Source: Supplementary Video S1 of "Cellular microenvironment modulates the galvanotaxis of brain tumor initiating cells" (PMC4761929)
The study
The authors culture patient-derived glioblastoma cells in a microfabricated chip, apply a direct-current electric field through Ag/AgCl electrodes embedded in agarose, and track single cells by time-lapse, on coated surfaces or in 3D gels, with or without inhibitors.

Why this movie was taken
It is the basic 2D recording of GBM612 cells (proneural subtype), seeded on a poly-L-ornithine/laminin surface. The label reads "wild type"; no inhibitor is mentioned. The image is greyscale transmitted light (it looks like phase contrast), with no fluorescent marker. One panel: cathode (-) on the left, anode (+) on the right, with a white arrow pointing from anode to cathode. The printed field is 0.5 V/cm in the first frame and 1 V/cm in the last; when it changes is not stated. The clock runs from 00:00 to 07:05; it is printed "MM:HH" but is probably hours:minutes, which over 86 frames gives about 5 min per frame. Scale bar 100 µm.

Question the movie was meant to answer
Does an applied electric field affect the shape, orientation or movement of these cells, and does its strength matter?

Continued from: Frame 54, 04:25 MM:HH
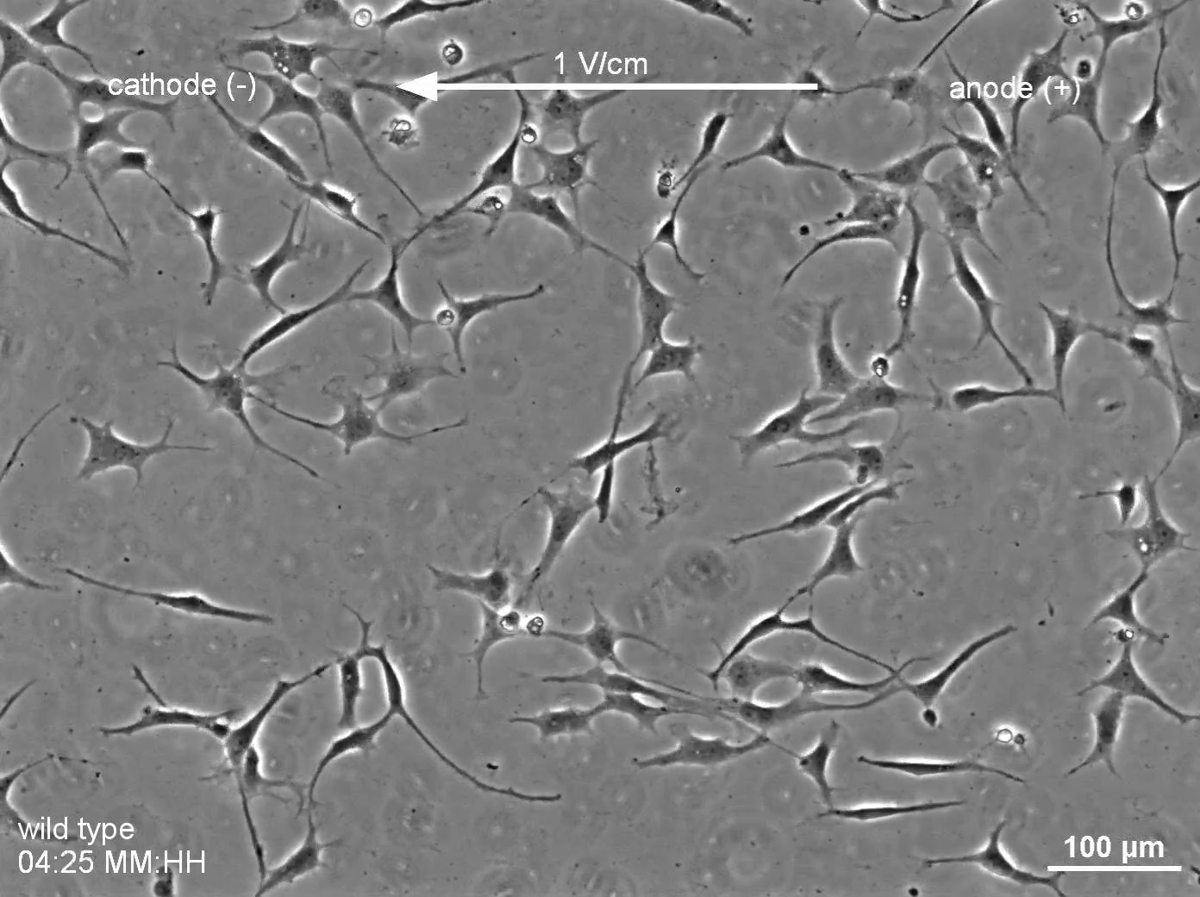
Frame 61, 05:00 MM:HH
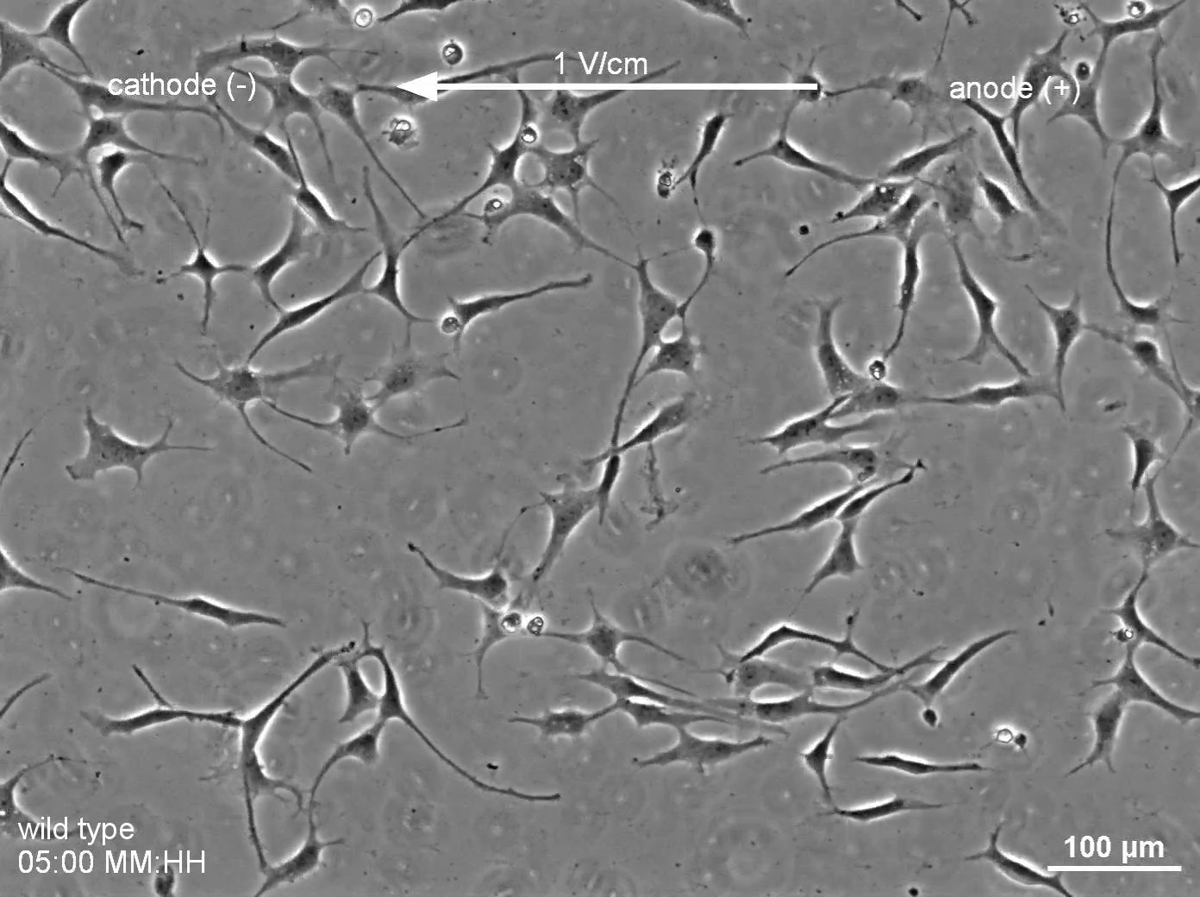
At 1 V/cm the anodal bias continues, with front growth and rear release both contributing. A central cell drives its anodal arm about 35 µm farther while withdrawing a side arm, becoming a spindle nearly along the field, and an upper cathodal-side cell extends similarly. Cathodal processes shorten by about 30 µm in a lower central cell and in one near the anodal side's bottom edge. The long cathodal-side spindle advances only 10-15 µm, slower than before.

The field still does not dictate every front: two lower anodal-side spindles lose about 15-25 µm of anodal process, while a central cell extends cathodeward. Contacts may compete too. A compact central cell moves about 30 µm anodeward, drawing its upper link thin, and its lower process meets a neighbour by 04:55, perhaps gaining traction. The former teardrop cell respreads into a short spindle across the field, suggesting recovered adhesion without field alignment. No division is evident here.

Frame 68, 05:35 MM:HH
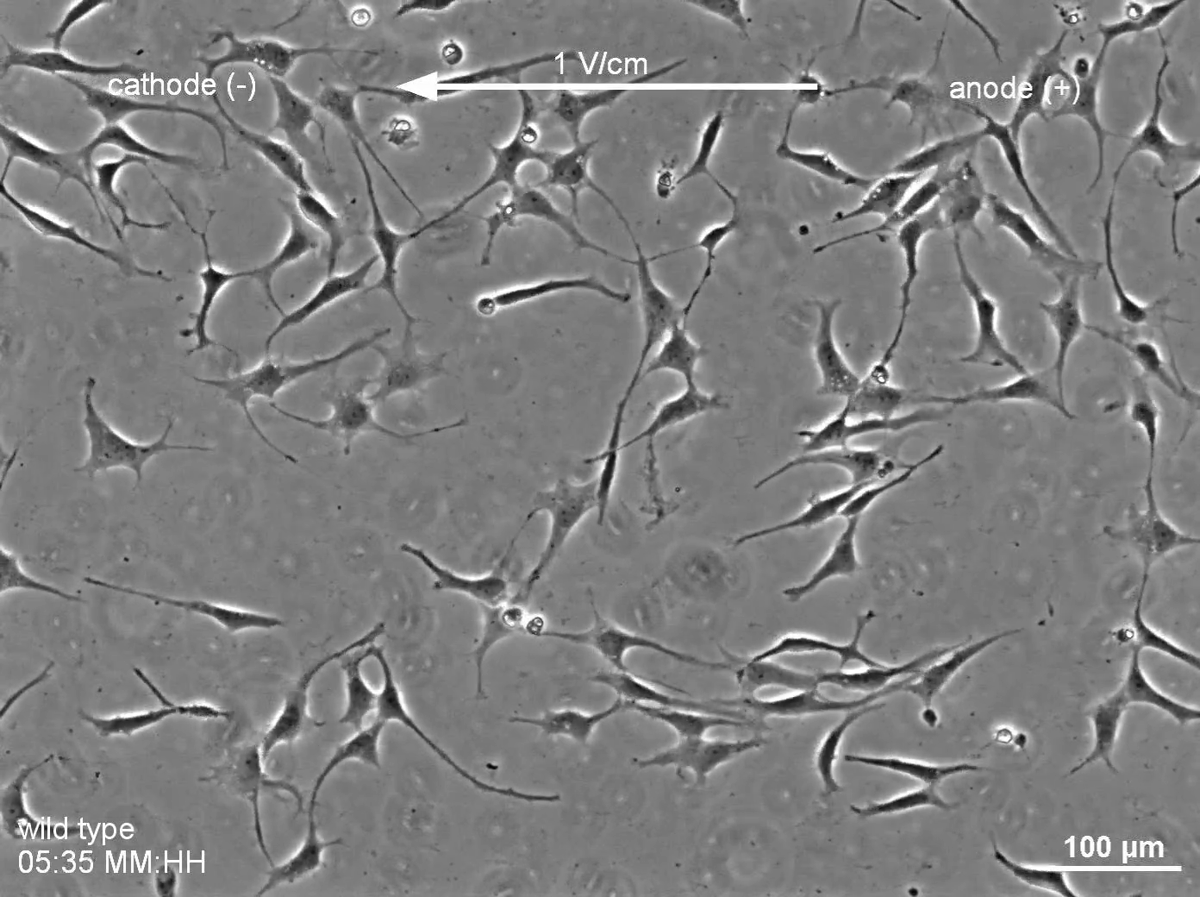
The anodal bias continues at 1 V/cm, and some cells now couple front and rear well enough to translocate. A central spindle glides about 25-30 µm almost straight anodeward, losing a side arm and dragging a phase-bright body at its rear. A cathodal-side stellate cell lengthens its anodal arm by about 40 µm. On the anodal side, one cell withdraws about 40 µm of cathodal process, and the long cathodal-side spindle shortens its tail by about 25 µm while its front barely moves. That rear-first step fits myosin-driven release, with protrusion lagging.

The fastest front is a ruffling lamella on the upper anodal side, which advances roughly 50 µm obliquely anodeward until it meets a neighbour.

Contacts and internal polarity still compete with the field: a small stellate cell lengthens across it, an anodal-edge spindle glides about 30 µm across it, and a lower cell creeps cathodeward. The long branched body on the lower cathodal side resolves into two cells; no division is evident, so they were probably already separate cells in contact.

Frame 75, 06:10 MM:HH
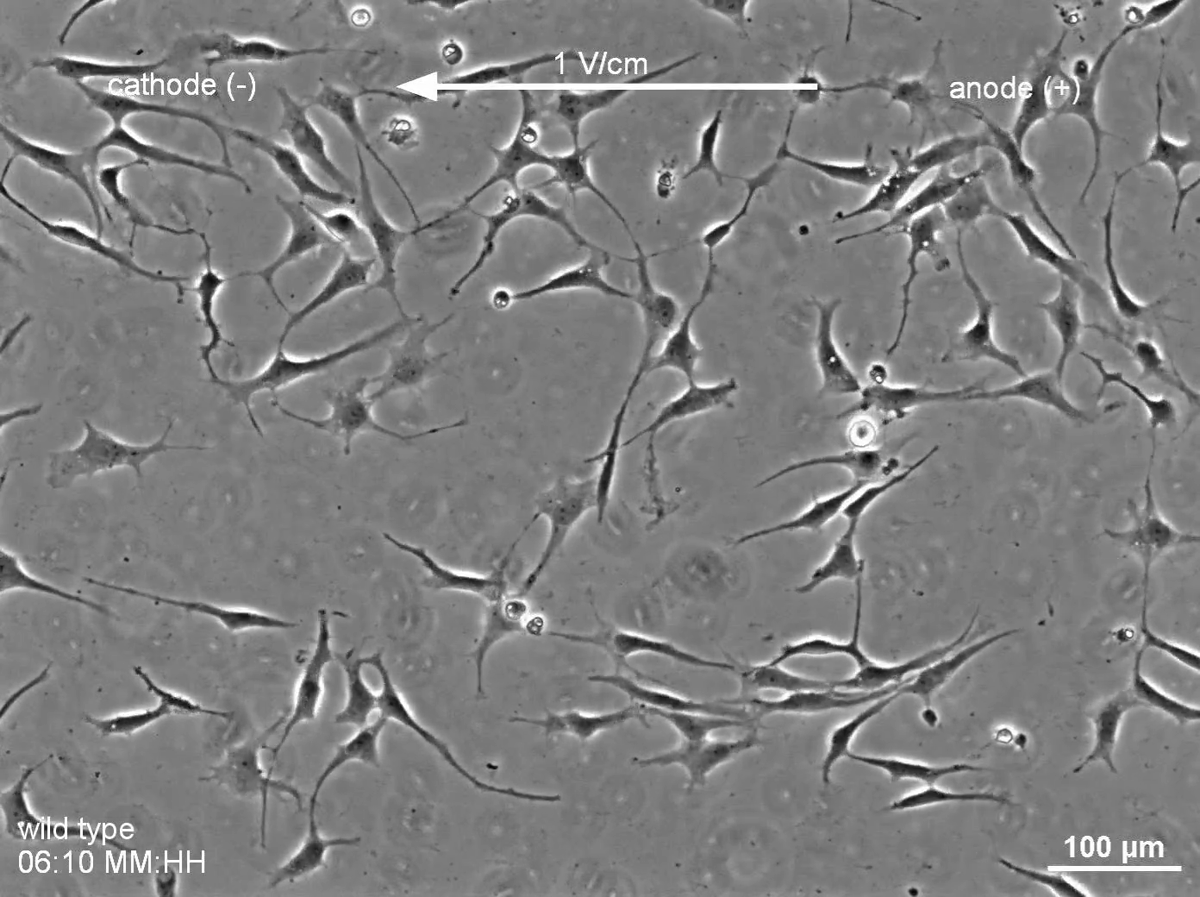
At 1 V/cm several cells are still translocating anodeward, now with the rear following the front. The uppermost cathodal-edge spindle glides about 30 µm toward the anode, the lowest anodal-side spindle about 35 µm, and a branched cathodal cell pushes its front about 40 µm. This suggests that actin-driven protrusion and myosin-driven rear release stay coupled, although speeds vary too much to show a field-strength effect.

Other cells defy the cue. A cathodal-side stellate cell withdraws its arm lying across the field and fans a lamella cathodeward, while an anodal-side spindle grows a branched process cathodeward. In the lower cathodal cluster, a cell loses its oblique anodal link and recoils into a spindle across the field, so lost anchorage can also reset its axis. A small central cell instead extends to an anodal neighbour.

On the anodal side, a long cell lying along the field abruptly retracts and becomes a bright sphere between 05:45 and 05:50. It is probably entering mitosis, which would suspend migration, but has not divided.

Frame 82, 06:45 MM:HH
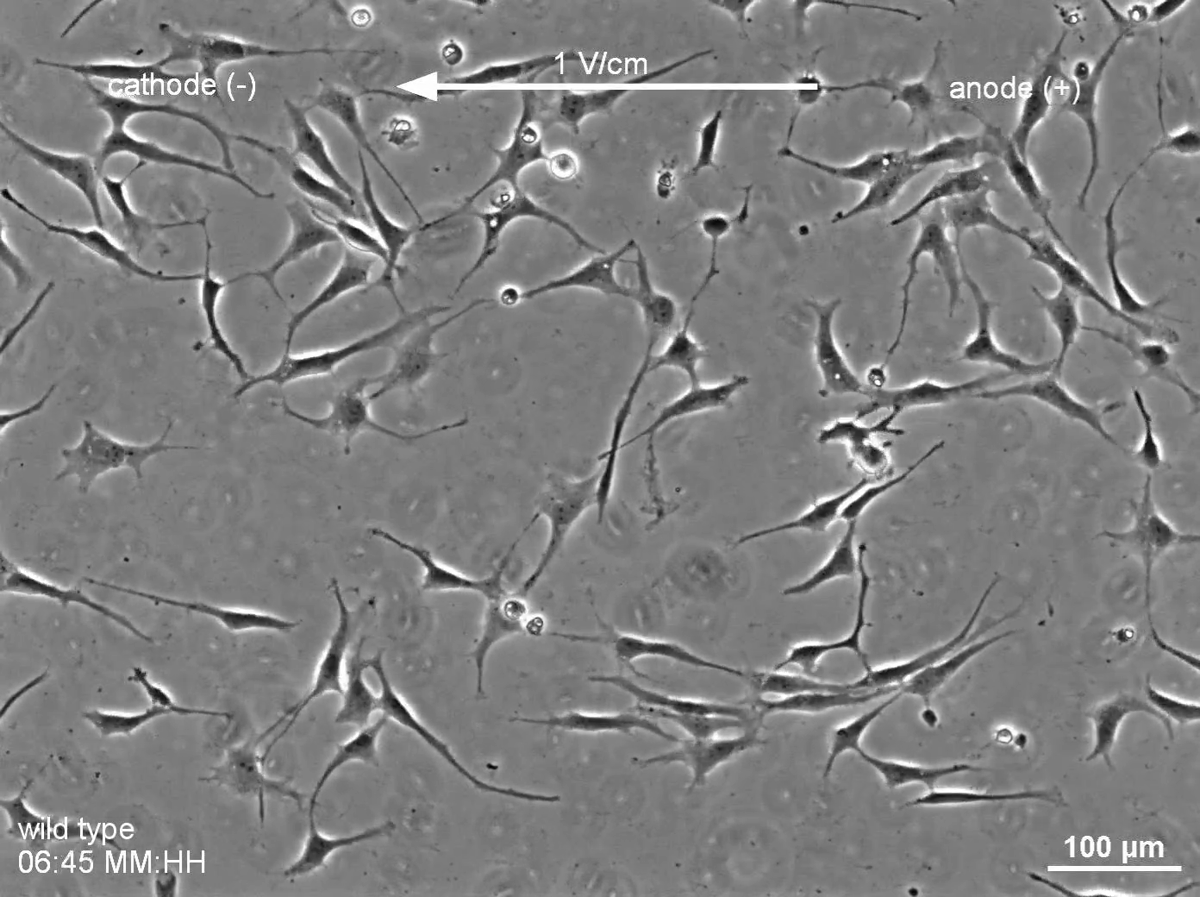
At 1 V/cm the anodal bias holds, and front growth now leads in several cells. The lowest anodal-side spindle pushes its front about 40 µm anodeward while its rear follows only about 10 µm, stretching it along the field. A lower central cell and one at the cathodal edge extend about 30 µm the same way. Rear release contributes too: an upper anodal-side cell withdraws about 40 µm of its cathodal end, probably under myosin II tension.

Lost anchorage still resets shape independently of the field. The slender central cell loses its upper anodal link by 06:35, recoils and becomes compact, and an anodal-edge cell drops its cathodal arm to become a spindle across the field.

The earlier anodal-side sphere was mitotic: it elongates at 06:20 and is two bright daughters at 06:25, about 35 minutes after rounding. From 06:30 they flatten and sprout arms. The adjoining spindle withdraws its cathodal process by 06:40 and draws into a bright, rounded body, so it may be entering mitosis next. A central stellate cell also rounds up, between 06:15 and 06:25, probably for the same reason.

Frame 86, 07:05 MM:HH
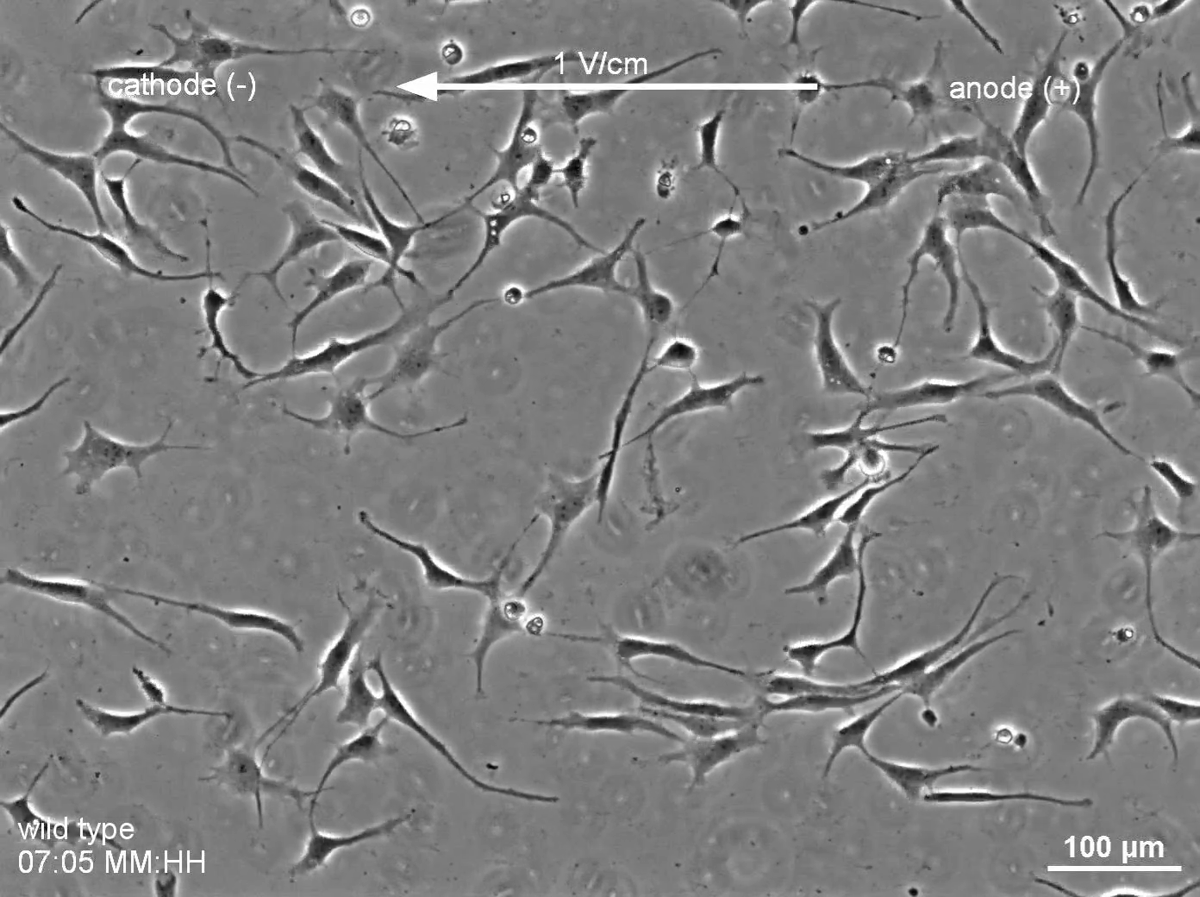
The anodal bias persists to the end at 1 V/cm. An anodal-edge spindle retracts its rear and glides about 35 µm obliquely anodeward, turning toward the field axis, while the lowest anodal-side spindle advances its front about 20 µm with its rear following. The uppermost cathodal-edge spindle withdraws roughly 40 µm of cathodal end, probably through myosin-driven release. Yet an upper anodal-side cell extends cathodeward.

The rounded central cell was mitotic: it cleaves around 06:50, and by 07:05 both daughters have sprouted short arms, presumably rebuilding adhesions, with no clear alignment to the field. The anodal-side daughters from 06:25 are spreading further; each sends a long arm anodeward but also pushes a broad end cathodeward, so neither has settled on one front. Their rounded neighbour stays a sphere without dividing. Centrally, one cell's process grows to meet a small neighbour, while the cell below compacts.

Overall, the field appears to bias front choice and rear release without stopping division or overriding contacts. With strength and elapsed time confounded and no field-free period, this movie cannot establish a dose effect.

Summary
These glioblastoma cells crawl on laminin, probably by pairing actin-driven protrusion at a chosen front with myosin II-driven release of the rear. At 00:00, at 0.5 V/cm, they were polarised in many directions. Their bodies show no net drift for about the first 45 minutes, then drift anodeward by only about 2 µm/h. The printed field rises to 1 V/cm at 03:05. The drift does not jump at once; it grows to about 5 µm/h from roughly 03:35 and stays there, as cathodal processes retract and anodal ones extend. Apparent body speed, about 21 µm/h and partly shape change, stays the same, so the field seems to steer rather than accelerate. The bias stays partial: some cells extended cathodeward, one cathodal-side stellate cell hardly moved all movie, and made or broken contacts often reset a cell's axis. Division continued in the field, with cleavages seen at 01:10, 02:15, 02:45, 03:30, 06:25 and 06:50. The field probably biases where fronts form and rears detach, through signalling this unlabelled movie cannot show.

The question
Partly answered. Movement is biased toward the anode: mean body drift along the field is about 1.7 ± 0.5 µm/h at 0.5 V/cm and 5.2 ± 0.4 µm/h at 1 V/cm, with little net drift across it, while debris on the surface shifts by less than 1 µm. The companion recording of fetal neural progenitors, under an arrow drawn the same way, drifts in the opposite direction, so the direction is unlikely to be a fixed property of the chip. In other work, most patient-derived glioblastoma lines tested also moved anodeward [PMC9027426]. Shape changed in individual cells, but orientation did not clearly follow: lower central cells came to lie along the field by 05:35, while the population's alignment did not change detectably. Causation is not secure from this movie alone, because there is no field-free period or polarity reversal. Strength is not resolved. Drift is faster at 1 V/cm, but a gradual rise over time fits at least as well as a step at the switch. The cathodal-side spindle advances about 55 µm between 03:25 and 04:55, then almost stalls for more than an hour at the same voltage.

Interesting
1. Fronts and rears uncouple. A lower cathodal-side cell keeps a long anodal process from 03:50 to 07:05 while its body barely moves. Traction or rear release may limit migration after direction is set. I am fairly sure of the stall, but not of its cause. Test it with paxillin and myosin II reporters, traction microscopy and blebbistatin.

2. Lower central spindles gather into a side-by-side bundle along the field by 05:35, and it persists, while the cells outside it show no gain in alignment. Contact guidance may amplify a weak electrical cue. The bundle is clear, but the mechanism is a guess. Compare sparse with dense cultures, block N-cadherin, and reverse polarity.

3. Daughters respread on different axes: with arms in several directions after 01:10, across the field after 02:15, roughly along it after 02:45, apart and obliquely after 03:30, with arms toward both poles after 06:25, and without clear alignment after 06:50. Mitosis may erase polarity, so each daughter must sense the field anew. Confidence is low with so few divisions. Track many divisions with and without field, with an actin reporter.

